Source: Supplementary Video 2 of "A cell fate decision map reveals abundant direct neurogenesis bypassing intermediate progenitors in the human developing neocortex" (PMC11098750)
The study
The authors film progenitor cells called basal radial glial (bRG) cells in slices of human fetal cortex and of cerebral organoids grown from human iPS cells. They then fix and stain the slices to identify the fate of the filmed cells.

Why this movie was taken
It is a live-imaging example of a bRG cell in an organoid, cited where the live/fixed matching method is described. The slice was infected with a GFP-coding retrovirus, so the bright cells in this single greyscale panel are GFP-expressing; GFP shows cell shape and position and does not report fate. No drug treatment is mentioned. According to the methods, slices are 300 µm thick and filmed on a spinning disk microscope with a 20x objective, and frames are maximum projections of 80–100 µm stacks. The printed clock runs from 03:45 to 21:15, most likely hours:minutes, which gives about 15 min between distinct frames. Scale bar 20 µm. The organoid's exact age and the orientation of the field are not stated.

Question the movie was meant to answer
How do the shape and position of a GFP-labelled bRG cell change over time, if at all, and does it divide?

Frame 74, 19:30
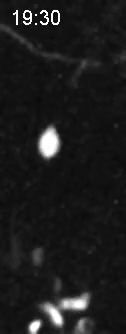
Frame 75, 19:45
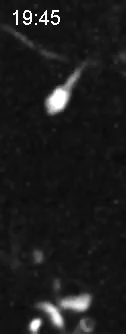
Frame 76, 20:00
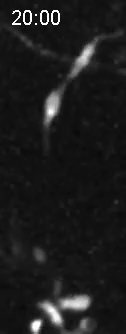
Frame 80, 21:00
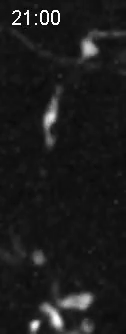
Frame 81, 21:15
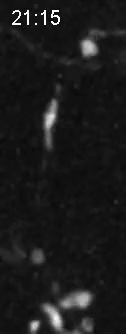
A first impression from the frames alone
The rear daughter's new process retraces the path of the vanished parental fibre. Seen: no tail is detectable behind the soma at 19:30-19:45. From 20:00 the rear daughter has a trailing process, and its far, faint part at 20:30 and 21:15 lies close to the course the parental fibre held at 17:45-18:45, heading toward its former bend. Inference: the process may be an ultrathin tether left behind by the soma and refilled with cytoplasm, or new growth guided by a channel, matrix track or neighbouring unlabelled fibre. Either would mean the route outlasts the cell's passage and that the rear daughter can quickly rebuild bipolar shape with a process pointing back. The appearance of a long tail within one 15 min interval favours refilling over growth from nothing.

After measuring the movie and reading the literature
New rear process follows the mother cell's route
In one filmed human brain-organoid stem cell that moved up its own fibre and divided, the rear daughter then showed a backward-pointing process lying within about 1-2 micrometres, in a flat projection, of where the mother's fibre had been, as far as that fibre's old bend; the movie cannot tell whether a hidden thread was refilled or a new process grew.

The tests that would name the cause could not be run: no z-stack, no membrane label, one cell. What follows is therefore a position result with an open mechanism.

A basal radial glial cell jumped up its own fibre and divided. The first reader noticed that the rear daughter soon had a backward process lying where the mother's fibre used to be.

For this one cell the observation holds. The fibre was steady, within about 1 px between frames. The soma ran along it, its centroid within 0.6 px at 19:15 and 19:30. No tail is found at 19:30 or 19:45. A short tail appears at 20:00; at 20:15 it is about 41 um long and on average 0.9 um from the fibre of 18:00-18:45. Its far part lies about 2 px from the old route, where straight extension or the soma axis misses by 6-7 px (20:15 and 20:30). It ends near the old bend. Drift and repeated frames do not explain it.

Several measurements are less kind. At 20:45 the fit loosens to 3.1 px; at 21:15 the soma axis fits nearly as well; at 20:00 the tail is too short to test; compared with the last fibre before the jump the largest deviation is 5 px; and nothing is retraced beyond the bend. All is in a projection of 80-100 um depth.

The reader inferred refilling from absence followed by sudden appearance. Absence is weak evidence: at 19:30 the leading fibre is just as invisible near the soma. A hidden tether is permitted, not shown. No other movie repeats the event cleanly (0 of 5). In Supplementary Video 1 a parent's own trailing process fades and returns, but only distally, and 3-4 px off its old line. Supplementary Video 3 is suggestive but confounded; the rest are crowded or show short tails. Speed does not decide, since neuroepithelial daughters regrow within minutes. I put tether refilling at 45% and guided growth at 35%.

The source paper prints this cell in Fig. 2b, tail included, without comment, and reports regrowth of a basal process elsewhere. The nearest opened paper, PMC5290330, shows radial fibres thinning almost to nothing in mitosis, re-thickening, and guiding the second daughter's fibre. What remains new is one example of a rearward process on a route the soma had just swept: a new case of a known kind. Membrane label, short intervals, z-stacks and many cells would be needed to go further.

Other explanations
(a) New growth guided by the vacated channel, matrix or an unlabelled neighbouring fibre: about 35%. For: fits the position equally well; NE daughters begin regrowth a mean 11.5 min after cytokinesis (PMC5290330). Against: no guide is visible; not testable here.
(b) Ordinary outgrowth from the rear pole that matches because the soma already sits on the old path: about 14%. For: one cell, one projection; at 21:15 the soma axis fits nearly as well (3.4 vs 2.5 px). Against: at 20:15 and 20:30 straight extension misses by 6-7 px and the old route by about 2 px, though that null rests on few rows.
(c) Chance overlap at another depth or another cell's process: about 5%. Against: continuous with the daughter in frames 76-78 and appears with it.
(d) Drift, display, ghosting or compression: about 1%. Against: no tail in frames 74-75, drift under 2 px.
Refilling and guided growth are not separable with cytosolic GFP at 15 min.

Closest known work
PMC5290330 (opened; human tissue and organoids): RG basal fibre thins in M-phase, at times nearly undetectable except for varicosities, then thickens along its whole length in one daughter; the other daughter grows its own fibre 'using the basal fibre of the sister cell as a guide'. It also weighs 'inflation' against regrowth, and NE daughters often regrow at a different position. Same: vanish/refill logic, a daughter following an existing route, organoids. Left as new: one bRG after MST, a REARWARD process, on the route its mother's soma had just swept.
PMC11098750 (source, opened): basal process regrowth; path not examined.
PMC7614879 (search abstract only): retraction fibres as memory of interphase shape in cultured cells; flat substrate, not tissue.
PMC7467727 (search abstract only): oRG morphology and mTOR; no retracing in the abstract.

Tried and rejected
Hidden-tether search at 19:30-19:45, single and stacked: negative, but the known leading fibre fails the same test at 19:30. Straight-line, vertical and soma-axis nulls: worse than the old path at 20:15 and 20:30; soma axis close at 21:15. Retracing beyond the bend: nothing at y 205-240. Residual stub at the mother's old soma site (box mean 171 before departure, 45 after, about 34 at the end): could anchor a tether but touches bright neighbours, so not used. Rows at 20:45-21:00: too weak to rely on. Supp. Video 1 as an exact repeat: rejected, because the process is of another type, only its distal part vanished and it returned 3-4 px off. Searches for tethers left by MST: none found.

